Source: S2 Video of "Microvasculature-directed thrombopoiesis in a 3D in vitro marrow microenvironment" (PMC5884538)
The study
The authors cast a microchannel network in type I collagen gel, line it with human umbilical vein endothelial cells (HUVECs) to make perfused microvessels about 100 µm in diameter, and embed megakaryocytes in the surrounding gel to study thrombopoiesis. The megakaryocytes are differentiated for about 10 days from human CD34+ cells of cord blood or mobilised peripheral blood; vessels are fed endothelial growth medium with thrombopoietin.

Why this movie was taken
Fixed samples give only snapshots, so living cultures were filmed to watch megakaryocytes and the vessel wall over time. No inhibitor is mentioned for this movie. It is a single greyscale panel that looks like transmitted light, with no visible fluorescent marker; the imaging mode is not stated. A white arrowhead is added, but the caption does not explain it. The printed clock runs from 00:00 to 11:15 over 136 frames, probably hours:minutes at about 5 min per frame (units not stated). No scale bar; culture day, cell source and flow during filming are not given.

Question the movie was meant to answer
How do megakaryocytes in the matrix behave over time in relation to the microvessel, and do their shape or position change?

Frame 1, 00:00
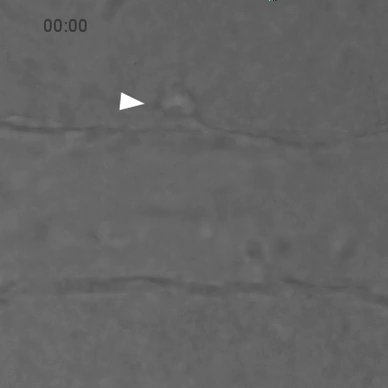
A perfused microvessel runs through type I collagen here, with the endothelial lining seen edge-on as two roughly parallel dark lines enclosing the lumen and the cell-bearing matrix lying outside them. HUVECs form this barrier, and megakaryocytes in the gel stand in for those in marrow. In marrow, mature megakaryocytes sit against sinusoids and push microtubule-driven proplatelets, or larger cell fragments, through the endothelium into the blood, where shear helps release platelets. The movie asks whether a living megakaryocyte moves, changes shape or engages the wall in this way.

At the start, the marked cell sits in the matrix just outside one wall as a compact, refractile body with no clear long extension into the lumen. If the vessel is about 100 µm wide, the cell is roughly 20–25 µm across, which suits a megakaryocyte, although without a marker a rounded endothelial cell or early sprout is possible. The wall's dark line rises toward the cell's flank, so cell and endothelium may already touch, or the lining may bulge around it; one focal plane cannot settle which. Both walls are otherwise largely continuous, and the faint rounded bodies within the vessel outline may be endothelial cells out of focus or loose cells in the lumen.

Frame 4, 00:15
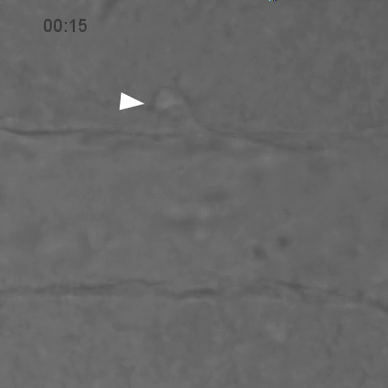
The marked cell stays anchored beside the endothelium while its body rounds up. Over these 15 minutes its refractile part goes from a crescent to a fuller dome. The whole gel also slides about 4 µm along the vessel, so most of the cell's apparent shift is not its own; relative to the matrix it moves only about 2 µm along the vessel and 1 µm away from the wall, taking the lumen as about 100 µm wide. The dark strand from the lining still reaches its flank, so contact probably persists. Actomyosin-driven cortical reshaping, in a cell held by matrix or endothelial adhesions, could produce such a small change, although a different optical slice could add to the new outline. No proplatelet-like extension crosses the wall.

The two dark bodies within the vessel outline do not slide with the gel, so relative to the matrix they advance roughly 3–7 µm along the vessel. That is far too slow for freely flowing cells and favours cells creeping on, or forming part of, the lining above or below focus. Both walls remain in place, with no visible breach.

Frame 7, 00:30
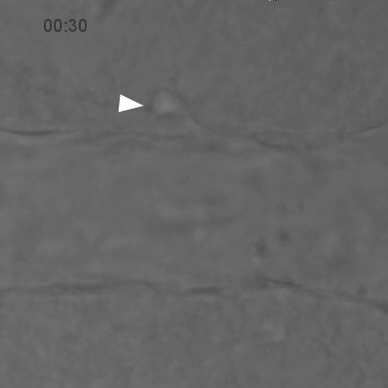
The marked cell holds its perch beside the endothelium as a compact body and makes no committed move. Its refractile part becomes rounder and better outlined, with a darker band along the side facing the vessel. It also settles about 2–3 µm back toward the wall, so the earlier slight retreat looks like a small wobble or focus change, not directed migration. The strand still runs from its flank to the lining, which fits an adhesion or an endothelial fold tethering it. Cortical actomyosin tension could keep such a cell round. No proplatelet-like process reaches the lumen.

The wall changes more: near the cell, its outline separates into overlapping, gently bowed strands, and segments of the opposite wall shift and sharpen. HUVECs are probably adjusting their edges and junctional overlaps, as they do in other living monolayers, although focus drift could bring different cell edges into view. The two dark bodies move only a few micrometres, largely together, again favouring attachment over free flow.

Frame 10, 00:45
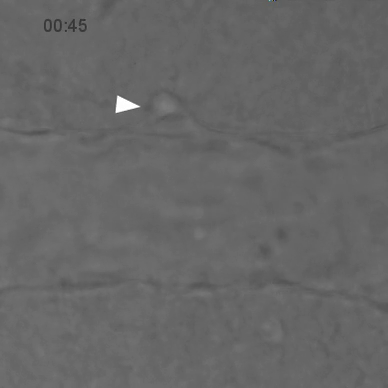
The endothelium keeps remodelling while the marked cell stays put, still compact and tethered by the strand on its flank. Its vessel-facing edge forms a sharper dark band, which may be the cell's own cortex or an endothelial edge pressed against it. Over these 15 minutes it sends no process into the lumen, so any interaction remains contact at the outer side of the wall.

Beneath the cell, a thin straight line that earlier joined the neighbouring wall segment loses that connection by 00:45 and is left as a short piece, while looser, bowed strands beside it change shape. On the opposite wall, a small bulge flattens and the outline becomes more continuous. HUVECs are probably sliding their overlapping edges through actin and VE-cadherin junction turnover, although a focus shift could also bring new edges into view. Without a tracer, neither a broken nor a continuous outline shows how tight the barrier is.

The two dark bodies move only 1–3 µm, slightly closer together, and remain probably attached.

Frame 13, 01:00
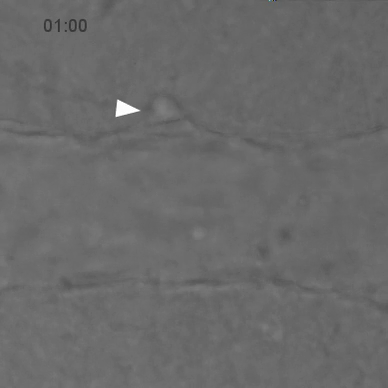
The endothelium is reorganising around the marked cell, so the lining now appears to run along the cell's vessel-facing side. From 00:50, the dark band beneath the cell lengthens step by step toward the neighbouring wall. By 01:00 it forms an almost continuous slanting line from a dip in the wall up to the strand on the cell's other flank. This favours the band being an endothelial edge, not only the cell's own cortex. The short straight piece below the cell persists but stays unconnected, so it does not close the wall there.

HUVECs are probably sliding or pulling their overlapping edges by actomyosin tension, although a focus shift could exchange one edge for another. The marked cell sits about 2–3 µm nearer the lumen with a flatter base, as if pressed against this lining, but sends no process through it.

On the opposite wall, short segments merge into a longer line. The two dark bodies separate by about 3 µm, reversing their earlier approach and still not behaving like freely flowing cells.

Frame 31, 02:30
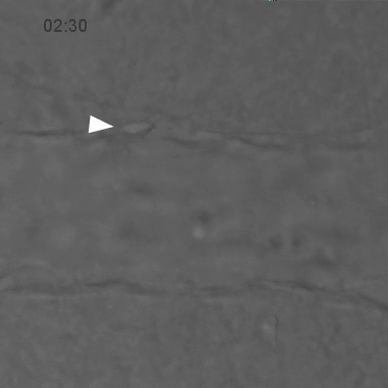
The marked cell has left its rounded perch and is spreading along the vessel wall. Over 90 minutes it moves steadily about 18 µm along the vessel and 13 µm toward the lumen, taking the lumen as 100 µm wide. First it lowers a foot along the lining, becoming wedge-shaped by 01:30, then draws its upright part down until it is a thin lens almost in line with the endothelium. Actin-driven protrusion on wall adhesions, with rear retraction, probably powers this.

The flank strand separates around 01:45–02:00, and the raised lining flattens, so any tether was temporary. The dark underside travels with the cell, weakening the 01:00 reading that it was an endothelial edge.

A megakaryocyte could be flattening against or entering the wall, but an endothelial cell re-spreading into the monolayer, or a cell partly leaving focus, would look similar. No proplatelet or completed crossing is visible.

The paired bodies shift about 8 µm along the vessel but remain together, consistent with attached, slowly moving cells.

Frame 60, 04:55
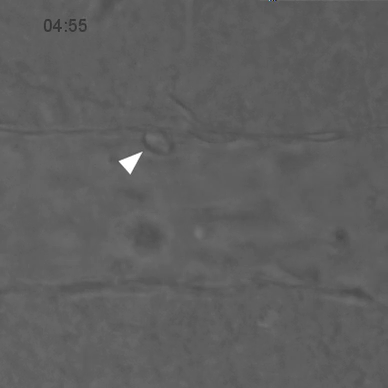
The marked cell appears to break through to the luminal side of the wall, most of it in one step. Until 03:05 it stays a thin, fading lens on the matrix side. By 03:10 the lens is gone and two rounded lobes replace it: one level with the wall, and a brighter one about 10 µm wide reaching almost 20 µm into the lumen. The gel and nearby wall look unchanged, so a general focus shift does not explain this. From 03:15 the lobes fold together and draw back toward the wall. A lobe about 8 µm wide persists from 03:55 to about 04:45, and by 04:55 the cell is a compact oval about 20 µm long, about 15 µm along the vessel from its 02:30 position, opposite to its earlier path.

A megakaryocyte could be squeezing whole through an endothelial gap. In mouse marrow RhoA restrains such whole-cell transit (PMC5481742). Alternatively, a cell already in the lumen landed as the lens flattened; a large dark body, about 20 µm wide, also appears in the lumen around 03:05–03:10. A HUVEC rounding up remains possible.

No platelet or fragment visibly detaches. A nearly continuous line along the cell's matrix side at 04:55 suggests resealing, but one focal plane cannot prove it. The paired bodies move farther along the vessel, with only one now distinct.

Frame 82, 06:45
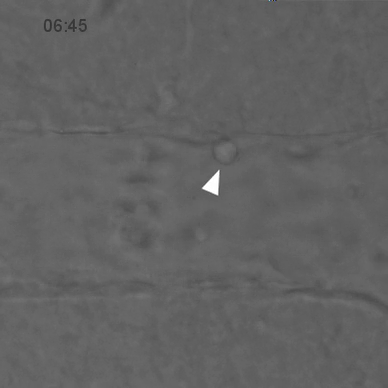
The marked cell now behaves like a rounded cell moving along the luminal face of the endothelium, strengthening the case that it entered whole. Its oval body has become a smooth sphere by 05:45, then travels on; over the interval it covers about 43 µm along the vessel and 6 µm farther inward. Progress nearly pauses around 05:45–06:00, then peaks near 1 µm/min at 06:10–06:20, far slower than free flow. The large dark body and small refractile body nearby barely advance, ruling out field drift.

Weak, rapidly renewed adhesions with amoeboid crawling, or slow rolling under residual flow, could move it. At 06:45 the lining bows to the cell's trailing side, suggesting persistent contact. The sphere is only about 13–16 µm wide, so my initial 20–25 µm estimate was weak evidence for identity; a small cultured megakaryocyte fits, but so does a rounded HUVEC. No proplatelet, fragment or division appears.

HUVECs are probably also rearranging, as new dark patches gather beside the large body, though focus may contribute.

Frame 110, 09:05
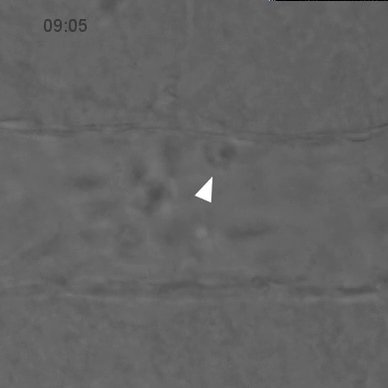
The marked cell loses its spherical form, reverses direction and then halts, which fits spreading and crawling on the inner surface of the endothelium. Between 06:50 and 07:05 its refractile interior turns dull, although the small refractile body nearby stays bright. By 07:30 it is irregular, with a dark patch and a separate streak behind it, and by 09:05 it measures about 20–23 µm along the vessel, up from roughly 16. Adhesion-driven flattening could produce this, though the cell moving out of the focal plane would also dull it.

The cell advances about 12 µm beyond its 06:45 position by 07:15 and pauses. From about 07:55 to 08:30 it backs up roughly 10–15 µm, then hardly moves until 09:05, ending close to where it was at 06:45. This reversal argues against steady rolling with flow and favours crawling or a tether pulling it back. No proplatelet or clearly detached fragment is seen.

Nearby, a dark body that becomes distinct around 08:20 closes on another, from roughly 20 µm apart at 08:40 to near contact by 09:05, so some cells here are motile, not simply fixed parts of the lining; they could be blood-lineage cells or HUVECs. The lining no longer bows toward the marked cell and has become a continuous double line, consistent with HUVEC edges overlapping there.

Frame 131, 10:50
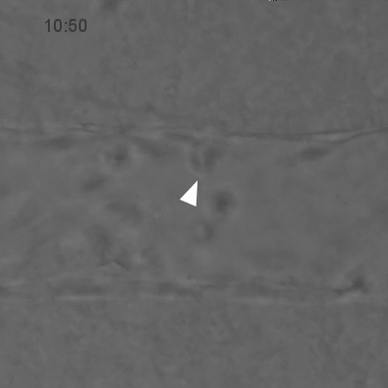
The marked cell is still motile on the vessel's inner surface, and it backs up again after its pause. It holds nearly still until about 09:30, retreats about 10 µm along the wall by roughly 10:05, mostly after 09:50, then holds, still irregular and close to 20 µm across. Repeated backward steps separated by stops favour crawling on adhesions over tethered wobbling. It sends out no visible proplatelet and loses no visible fragment.

Its neighbours also move, and in different directions. A dark rounded cell, probably the larger of the 09:05 pair, travels about 43 µm the opposite way, mostly before 10:05, then slows. A long dark body shortens and moves about 25 µm back, ending beside the small refractile body, which stays fixed. Opposing paths rule out field drift and argue against one flow carrying everything. These could be blood-lineage cells crawling, or HUVECs seen on the wall above or below focus.

Along the lining, a spindle-shaped body now sits just inside the near wall and a dark bump stands on the far wall, probably HUVECs reshaping, though focus may contribute.

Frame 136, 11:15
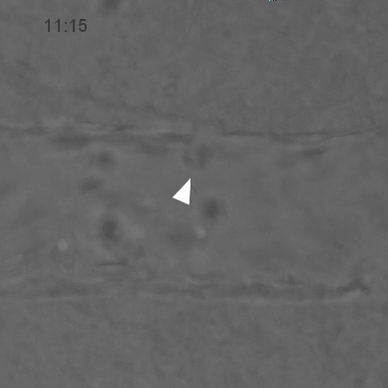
The marked cell ends the movie still intact and motile on the vessel's inner surface. It creeps about 5 µm farther back along the wall, slowly at first and mostly after 11:05, as if weak adhesions let go and re-form. Two neighbouring dark cells move about 9 µm roughly the same way, while the far-wall bump hardly moves, so this is not field drift.

Near the far wall, a dark cell becomes distinct by 11:05 and moves about 13 µm the opposite way, mostly within 5 minutes. It may have crawled, been nudged by residual flow, or come into focus. The small refractile body turns from ring to spot, probably a focus change. A peaked edge beside the far wall flattens to a line, consistent with HUVEC remodelling.

Over 11 hours, the cell's path best fits whole-cell entry into the lumen, without visible proplatelets or platelet release. Its identity remains unproven without a marker, and the sudden step at 03:10 leaves a small chance that the cell followed afterwards is a different one.

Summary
HUVECs form the vessel wall in collagen, and megakaryocytes in the gel can reach the lumen only by crossing it. From 00:00 to 01:00 the marked cell, probably a megakaryocyte, stays compact against the matrix side while neighbouring endothelial edges rearrange. By 02:30 it has flattened into a thin lens almost in line with the wall. The crossing itself appears abrupt: between 03:05 and 03:10 the lens gives way to two rounded lobes, one level with the wall and one reaching almost 20 µm into the lumen, if the vessel is 100 µm wide. The lobes merge, and by 04:55 an oval body lies inside the vessel outline with a nearly continuous lining behind it. It rounds into a sphere by 05:45 and moves about 43 µm along the wall by 06:45. It turns dull and irregular from about 07:00, backs up from 07:55 and again after 09:30, and is still present at 11:15. The lining keeps remodelling throughout, and other cells within the vessel outline move in differing directions. No proplatelet or clearly detached fragment is visible.

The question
The movie partly answers it. The marked cell changes both shape and position: rounded outside the wall (00:00–00:45), flattened in line with it (02:30), lobed across and inside it (03:10), then compact inside the vessel outline (04:55) and moving along it (06:45–11:15). Whole-cell entry into the lumen is the best reading, without visible proplatelet formation. Entry is not proven. In one projected plane a cell creeping over the vessel's outer surface would also appear inside the outline, and because the 03:10 step falls between two frames, a cell already in the lumen could have taken the lens's place. Without a marker, a HUVEC is not excluded. Another refractile cell in the gel beyond the far wall lengthens at 01:45–02:15, shortens again, and is not seen to cross before it fades, so one followed cell cannot show how common entry is.

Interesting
Hours of flattening end in a jump of under 5 minutes at 03:10. An endothelial gap may open suddenly and let the cell body through. I am sure of the abrupt change, less sure that it is one cell crossing. Another movie of this study also shows a marked bright body appearing at the inner face of the wall between two frames. In mice, loss of megakaryocyte RhoA (PMC5481742) or of β1 and β3 integrins (PMC12507435) increases entry of whole megakaryocytes, so weak restraint in this gel might favour it. Imaging CD41-labelled cells and VE-cadherin every few seconds in three dimensions, with RhoA perturbed, would test this.

After apparent entry the cell stays near the wall and twice reverses (about 08:00 and 09:50). It may crawl on endothelial adhesions, which could hold megakaryocytes in place before platelet release. I am fairly sure of the reversals but unsure of their mechanism. Tracking labelled cells under measured flow, with integrin blockade, would test it.

More dark, rounded cells lie within the vessel outline at 09:05 and 11:15 than at 00:00, and one large body appears within about 10 minutes around 03:05. Other blood-lineage cells may enter, arrive or gather, or HUVECs may round up. I am fairly sure more are visible, but focus may contribute. Separately labelled HUVECs and megakaryocytes, counted in z-stacks over time, would separate these.

